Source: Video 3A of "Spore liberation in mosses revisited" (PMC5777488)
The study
The authors film and measure humidity-driven (hygroscopic) movements in spore capsules of the moss Brachythecium populeum. They study the teeth around the capsule mouth (the peristome, with an outer and an inner ring) and the capsule as a whole, and relate the movements to anatomy.

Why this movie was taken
Most of the other films follow a single outer tooth or isolated tooth layers; this one follows a whole capsule during hydration. A capsule without its lid (operculum), dry at the start, is immersed in distilled water in a Petri dish. It is seen from the side in one panel, through a stereomicroscope with a digital colour camera. There is no stain or fluorescent marker; colours are those of the specimen under incident light. The stated recording speed is 0.1 frames per second (one image per 10 s) and the video is labelled time lapse ×20; the exact interval between frames in this file is not certain. No clock or scale bar is visible in the frames supplied.

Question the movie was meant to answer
Does the shape of the whole capsule, or the position of its outer peristome teeth, change during hydration, and if so how and over what time?

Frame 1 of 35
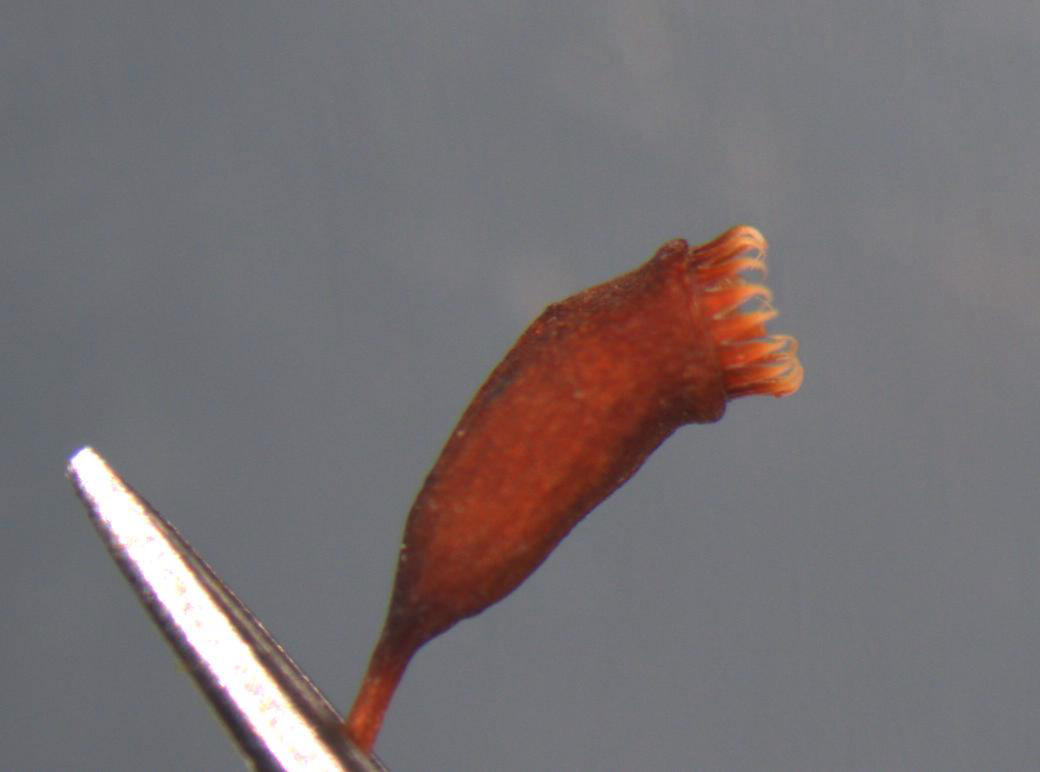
This is the spore capsule of *Brachythecium populeum*, an urn on a stalk (seta) held here by forceps. With its lid gone, its mouth is guarded by a double peristome: an outer ring of teeth and a more delicate inner ring, which I cannot distinguish here. Mature teeth consist of remnants of dead cell walls, so their movement is passive. In this and related mosses, two bonded wall layers swell unequally as they take up water, bending each tooth. Dry teeth generally open the mouth and wet teeth close it, so spores leave in dry air, when they can be carried by wind. The capsule wall may also change shape as its own walls hydrate. Immersing the whole capsule asks whether urn and teeth both respond, and which moves first.

At this moment the system looks dry or barely wetted. The outer teeth project forward from the mouth with gaps between them and only their tips hooked inward, so the mouth is not sealed. The urn is curved and asymmetric, narrowing behind a flared rim, probably because the wall has shrunk on drying, though some of that curvature is its inherited form. A single frame cannot show whether water has already reached the teeth, so this shape is the baseline.

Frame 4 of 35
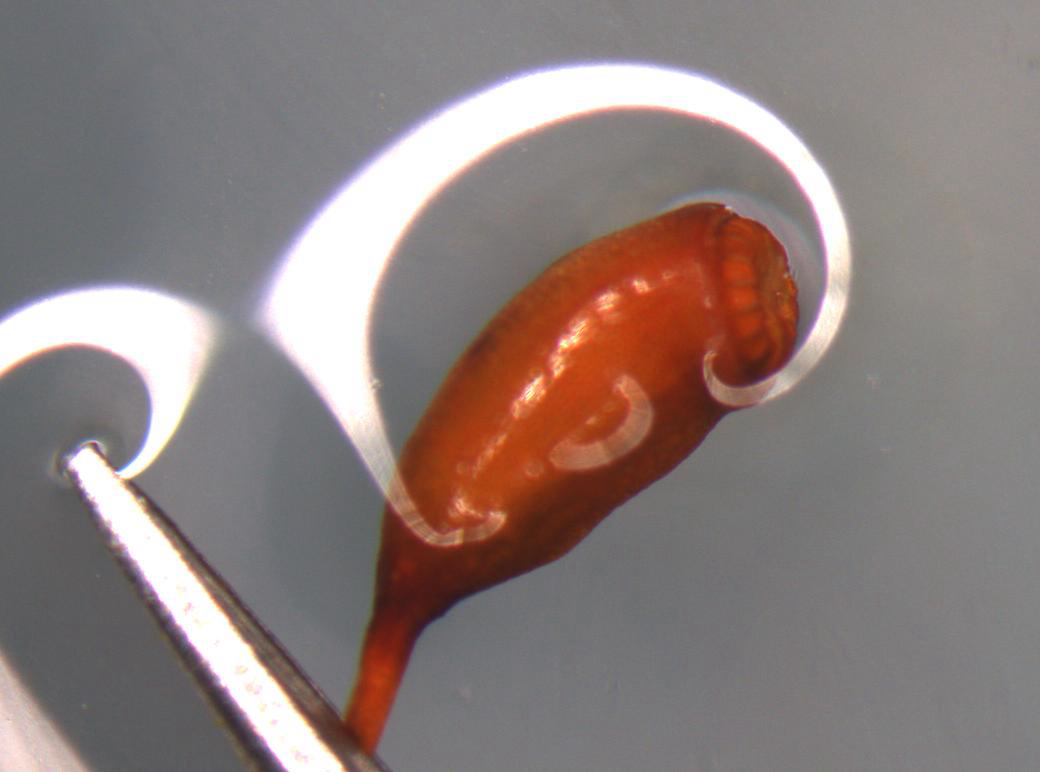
Water closes the mouth first, and the urn then starts to regain its volume. Just after wetting, the outer teeth have already lost their forward reach and bent inward over the mouth, while the urn is barely wider than when dry and keeps the pinch behind its flared rim. One frame later the urn has swelled sharply, and by now it is roughly a third wider at mid-length than when dry. The convex flank has filled out first and the pinch there is gone. The concave flank is still sunken, so the rim overhangs it like a lip. The pinch therefore came at least partly from drying, and refilling is under way rather than finished.

The teeth form a low, flat-topped, ribbed crown with their tips tucked into the mouth. The order fits the anatomy. Each tooth is a thin wall remnant that water soaks quickly; its outward-facing layer probably lengthens more than the inner one, driving it inward. In related mosses with full peristomes, moist air alone starts this closing (PMC6303758). The urn wall is several cells thick, so its collapsed cells probably take longer to refill and unfold. The water surface bends light around the capsule, but that alone would not fill one flank and leave the other sunken.

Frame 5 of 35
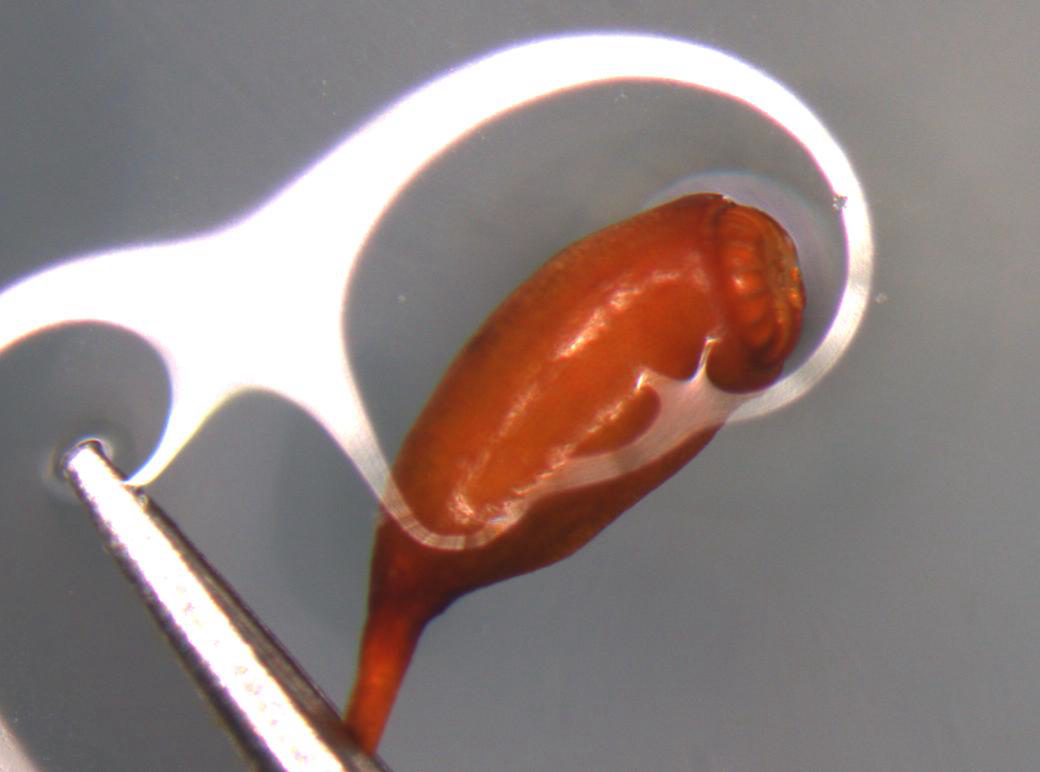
The urn keeps refilling while the teeth hold the mouth closed. Its mid-length width grows by about another 5%, and nearly all of that comes from the concave flank, which is still being pushed outward from its dry, sunken position. The convex flank had already filled and hardly changes. The two sides of the wall therefore hydrate or unfold at different speeds, perhaps because the concave side had collapsed further on drying. The distance from neck to mouth also increases slightly, and the whole urn begins to tilt upright by about one degree.

The outer teeth remain arched inward, and their ribs stand out more clearly on a slightly rounder crown. I see no reopening, so the refilling rim is probably carrying the tooth bases outward or turning a little toward us.

The water meniscus around the capsule changed shape in the same interval, so altered refraction may contribute to the outline. It is unlikely to explain a gain confined to one flank.

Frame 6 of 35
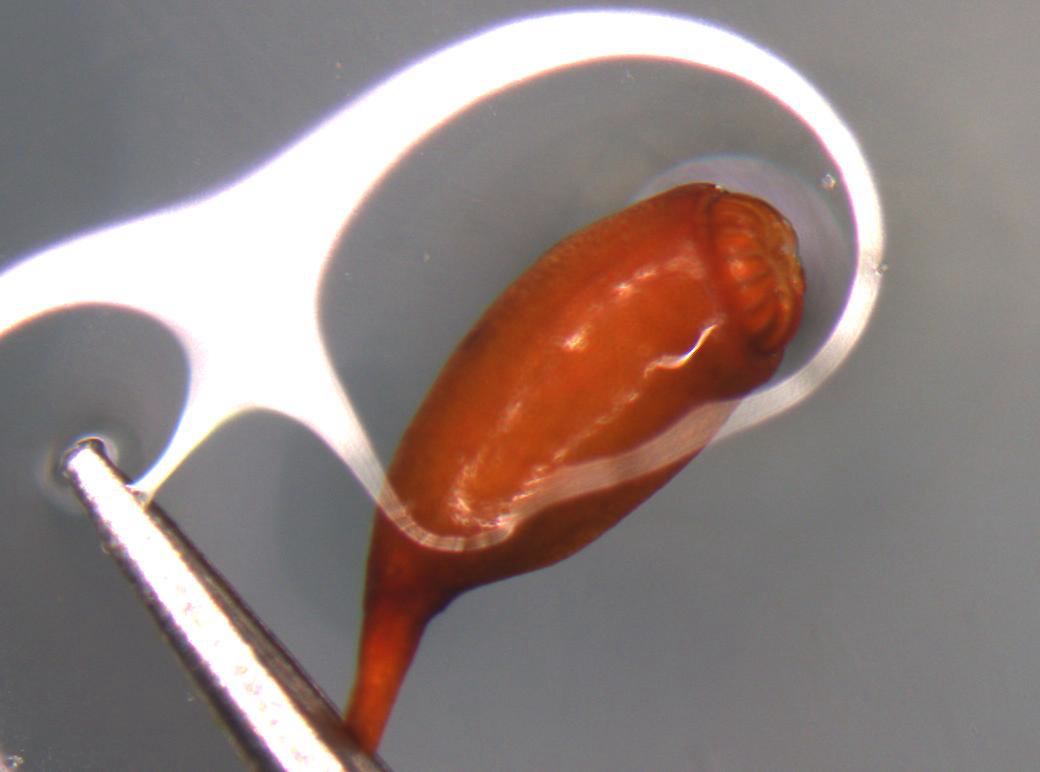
The urn is still filling out on its concave side, and the whole capsule has begun to swing upright, while the outer teeth stay shut. Mid-length width rises by about another 4%, again from the concave flank moving outward, as expected if a wall that had sunk inward on drying is being pushed back out as its cells take up water. The shift of the back and of the shoulder behind the rim is mostly the swing. The mouth end turns upright by a little over one degree while the stalk end, held by the forceps, barely moves, so drift of the whole capsule cannot explain it. Water uptake is therefore probably changing the wall near the neck as well as the urn's fullness, although a slight roll or a pull from the water surface is possible.

The teeth now read as a clear ring of ribs converging over the mouth, with no gaps opening between them. They have probably finished most of their bending, and the clearer view may come from the rim turning slightly.

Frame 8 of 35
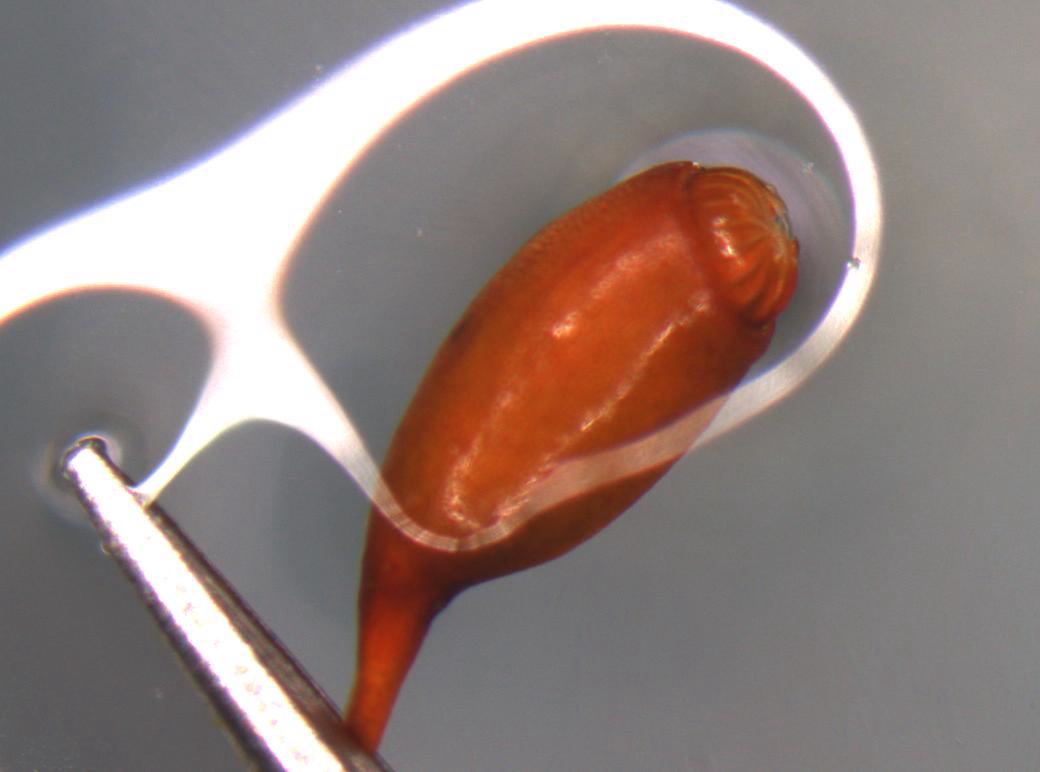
The hydrating capsule is now visibly swinging about its stalk end, while its urn completes most of its refilling. With the forceps steady, the mouth end turns upright by about three degrees over two frames. Mid-length width gains another 4% or so, still from the concave flank, and the lip that overhung this flank behind the rim has nearly disappeared. The neck or the concave side of the wall is probably lengthening more than the other side as it wets, which would both fill the hollow and push the urn upright. The retreating meniscus could also be releasing or pulling a flexible stalk.

The closed teeth now form a broader, rounder dome with ribs converging on a common centre, in place of the flatter crown seen just after closing. They show no reopening. The rim is turning with the urn, so part of the rounder look is a more open view of the same closed teeth; slow final swelling of the teeth could add to it.

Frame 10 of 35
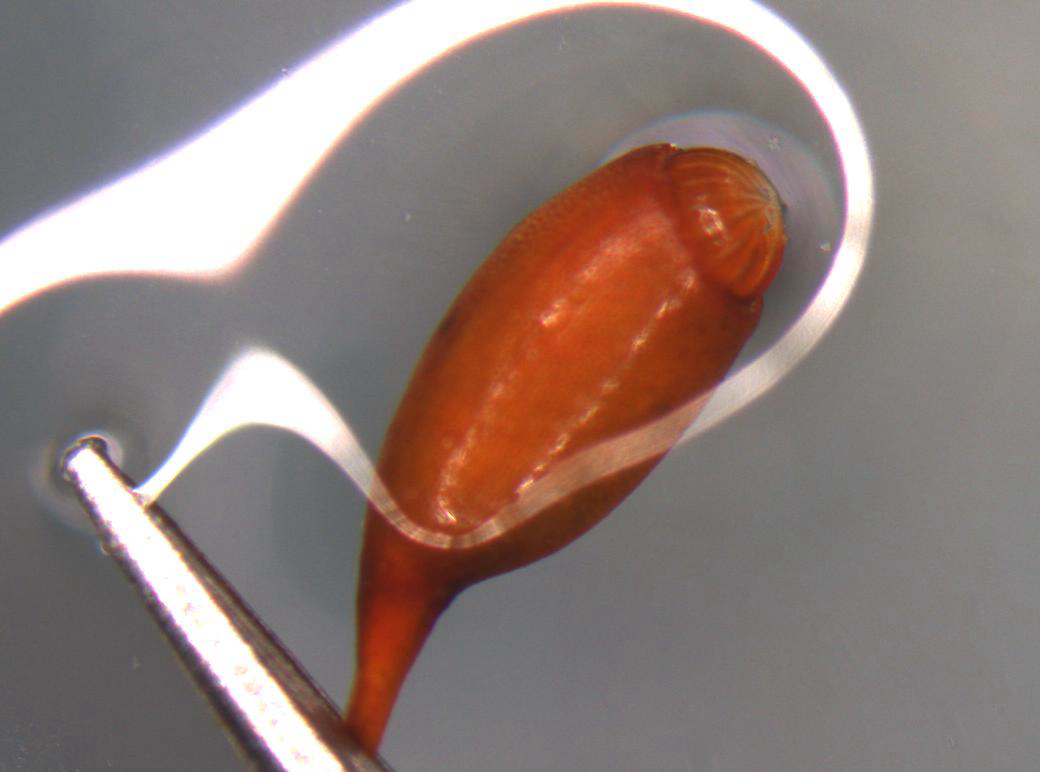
The hydrating capsule keeps turning upright, and this now outweighs any gain in girth. Its mouth end swings about another three degrees while the gripped stalk stays fixed, and the urn widens by only about 2%, so it moves largely as a unit. The top of the neck is broadening, mainly on its concave side. Swelling there would act like a wedge, pushing the urn upright and straightening part of the bend that drying probably added to the naturally curved capsule. The swing is about equal in each step, with no jump as the water-surface reflection splits beside the capsule. That weakens the idea of a sudden surface-tension release, although a slow pull remains possible.

The outer teeth stay shut, but their dome looks smoother, with shallower grooves between the ribs near the lower rim. The rim keeps the same width, so it is not spreading beneath them. The swollen teeth may be fitting together more closely edge to edge, or the changed viewing angle may hide the grooves.

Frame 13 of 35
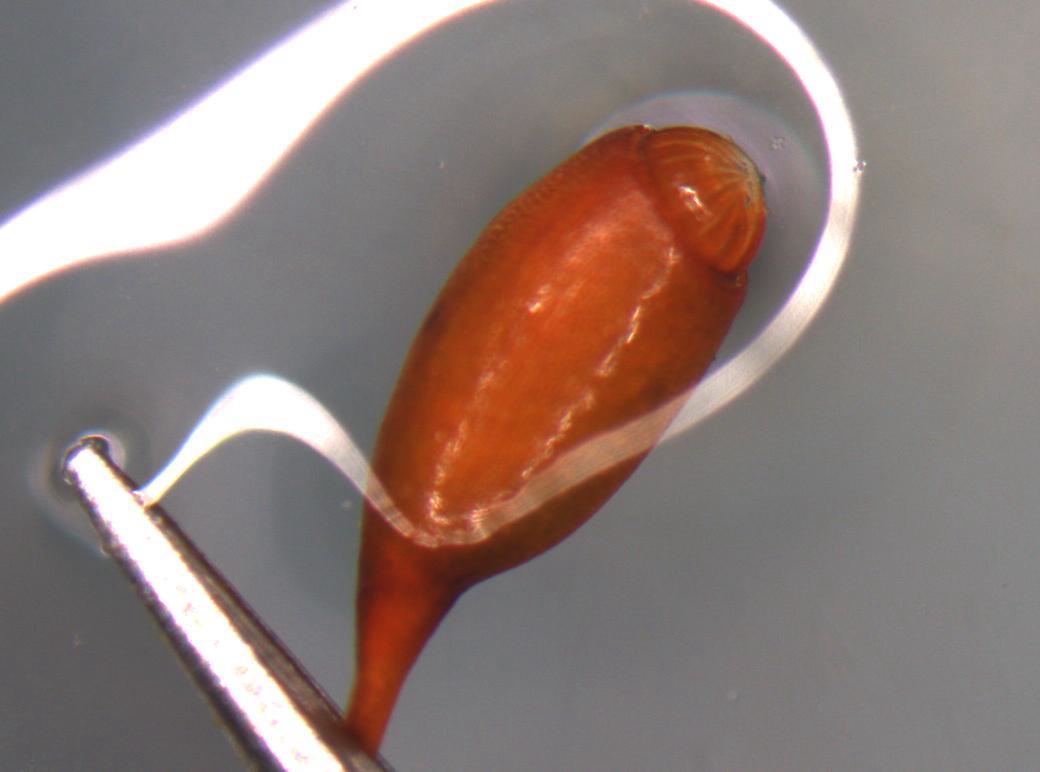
The capsule is still straightening on its neck, and the neck is now the part that keeps filling. Its mouth end swings roughly another three degrees upright while the gripped stalk holds still. The urn's girth and length stay the same and both flanks move together, so the urn turns as a nearly rigid body. The upper neck, by contrast, goes on broadening on its concave side, and the sharp notch where neck meets urn becomes shallower. Unequal swelling of dead or collapsed walls on the two sides there would ease the bend without any living growth.

The swing looks slightly slower per frame than before, as expected if those walls are approaching saturation. The water surface beside the capsule barely changes in the last step while the mouth end still moves, which further weakens the idea of a meniscus pull without excluding it.

The outer teeth travel with the rim as an unchanged closed dome, so they probably reached their wet position much earlier than the capsule.

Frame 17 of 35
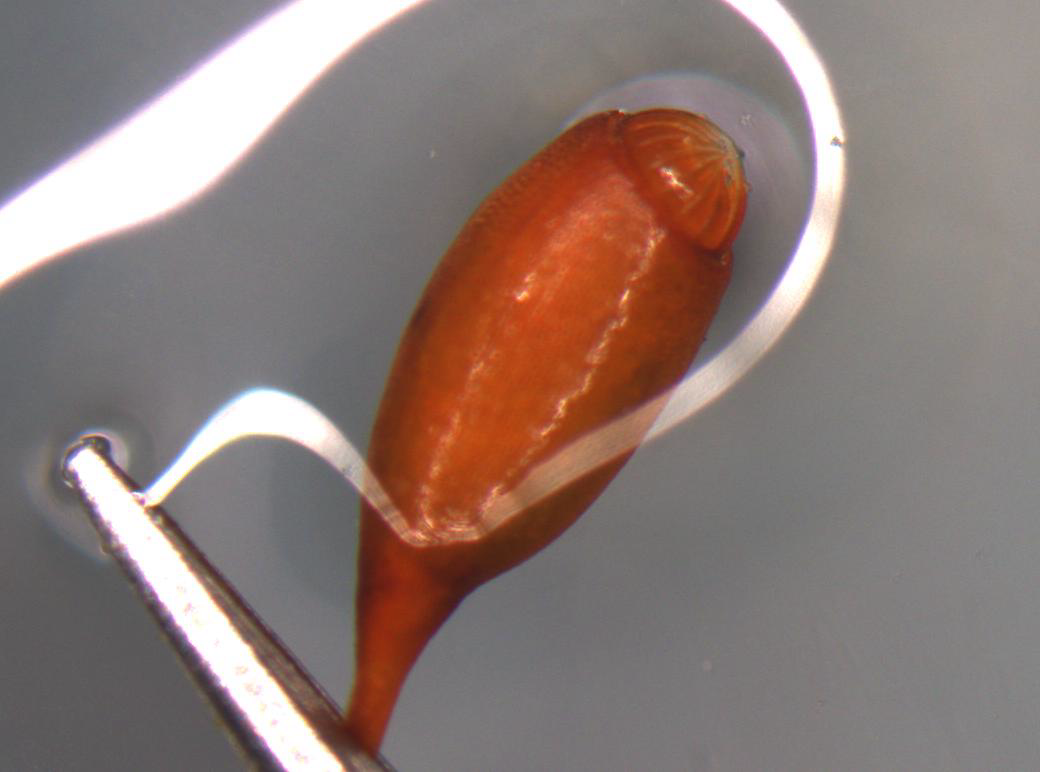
The urn is still easing upright at its neck, but more slowly, as expected if the unevenly swelling walls there are nearing saturation. Its mouth end swings about three degrees over four frames, compared with roughly three over the previous three. The gripped stalk holds still and displacement grows toward the mouth. The upper neck broadens by about another 7%, nearly all on its concave side, so the notch beneath the urn is opening into a smooth cone. The hinge is therefore probably the tissue of the upper neck and urn base swelling on one side. The urn's girth barely changes, which suggests that its own refilling is over.

The water surface around the mouth shifts in the same direction as the capsule, either because the capsule carries it or because it pulls the capsule. My earlier argument against a meniscus pull therefore gains no support here.

The outer teeth remain a closed, ribbed dome carried along with the rim. They hold their wet posture with no sign of reopening, so continued immersion is not bending them further at a visible scale.

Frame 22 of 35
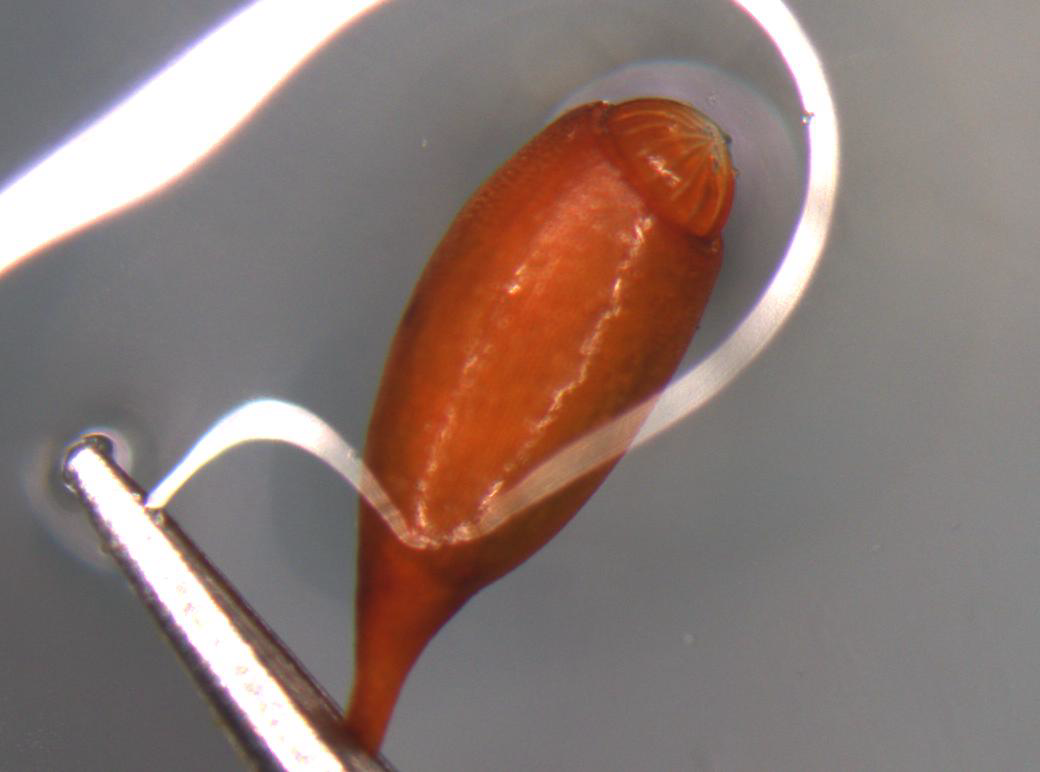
The capsule is nearing its wet resting posture. The urn still eases upright, but only by roughly another two degrees over five frames, a lower rate per frame than before. The movement is steady, with the gripped stalk still and the mouth moving most. The upper neck keeps broadening on its concave side, by about 5%, while the urn gains no clear girth. Neck swelling and swing thus continue and slow together after the urn has refilled, which fits the neck acting as the hinge. The outer teeth ride along as the same closed, ribbed dome.

The paired broken highlights on the flank join the water-surface reflection near the urn base, so they probably trace the edge of the water on the wall. If so, part of the urn lies at the surface under only a thin film, and uneven wetting or a slow surface pull could contribute to the swing.

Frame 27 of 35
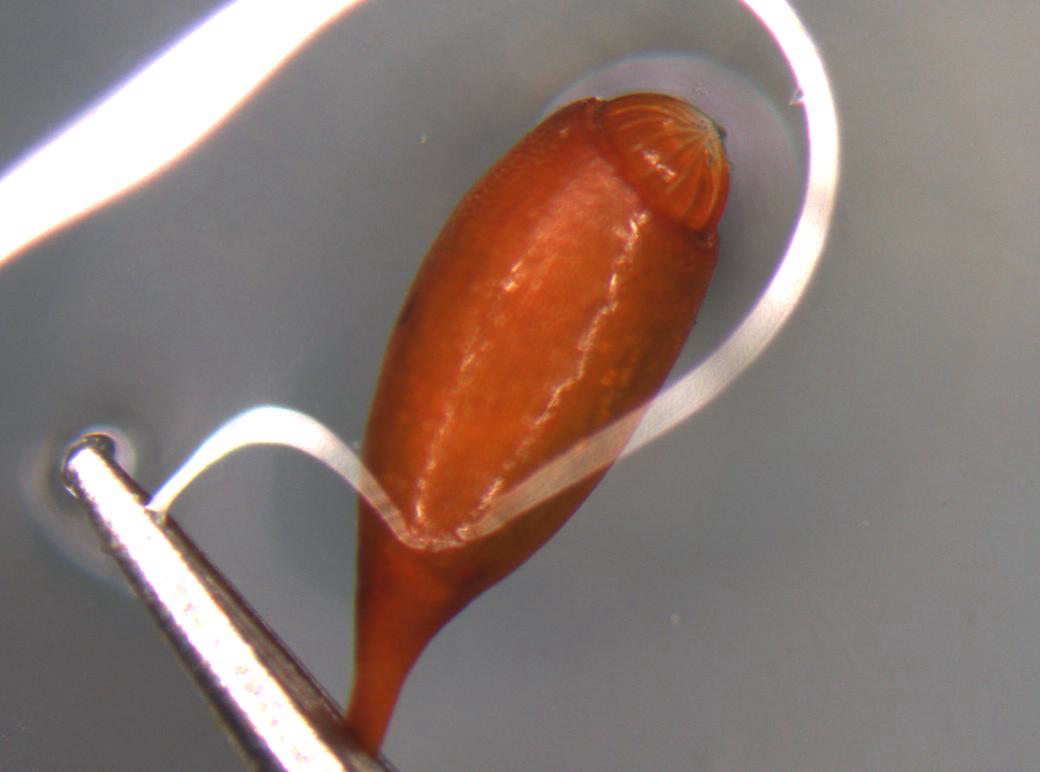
The capsule has almost reached its wet resting posture. Its mouth end eases upright by about one degree over five frames, compared with roughly two degrees over the previous five, while the gripped stalk stays still. The upper neck gains only a few percent more width, all on its concave side. This shared tapering fits dead or collapsed walls of the upper neck and urn base running out of capacity to swell. The urn's girth and length do not visibly change, so its refilling appears complete at this scale. The reflection of the water surface keeps drifting slowly as the swing fades, so a small surface pull may still contribute.

Small pale, rounded spots have emerged along the concave flank, several with a brighter outline. They are probably gas bubbles gathering inside the wet urn, seen through a wall that is becoming more translucent. A companion film from the same study shows clearer rings growing in a wet urn of this moss. Spore clumps could look similar here.

The outer teeth stay locked in the same closed dome, so prolonged wetting neither reopens nor visibly tightens the mouth.

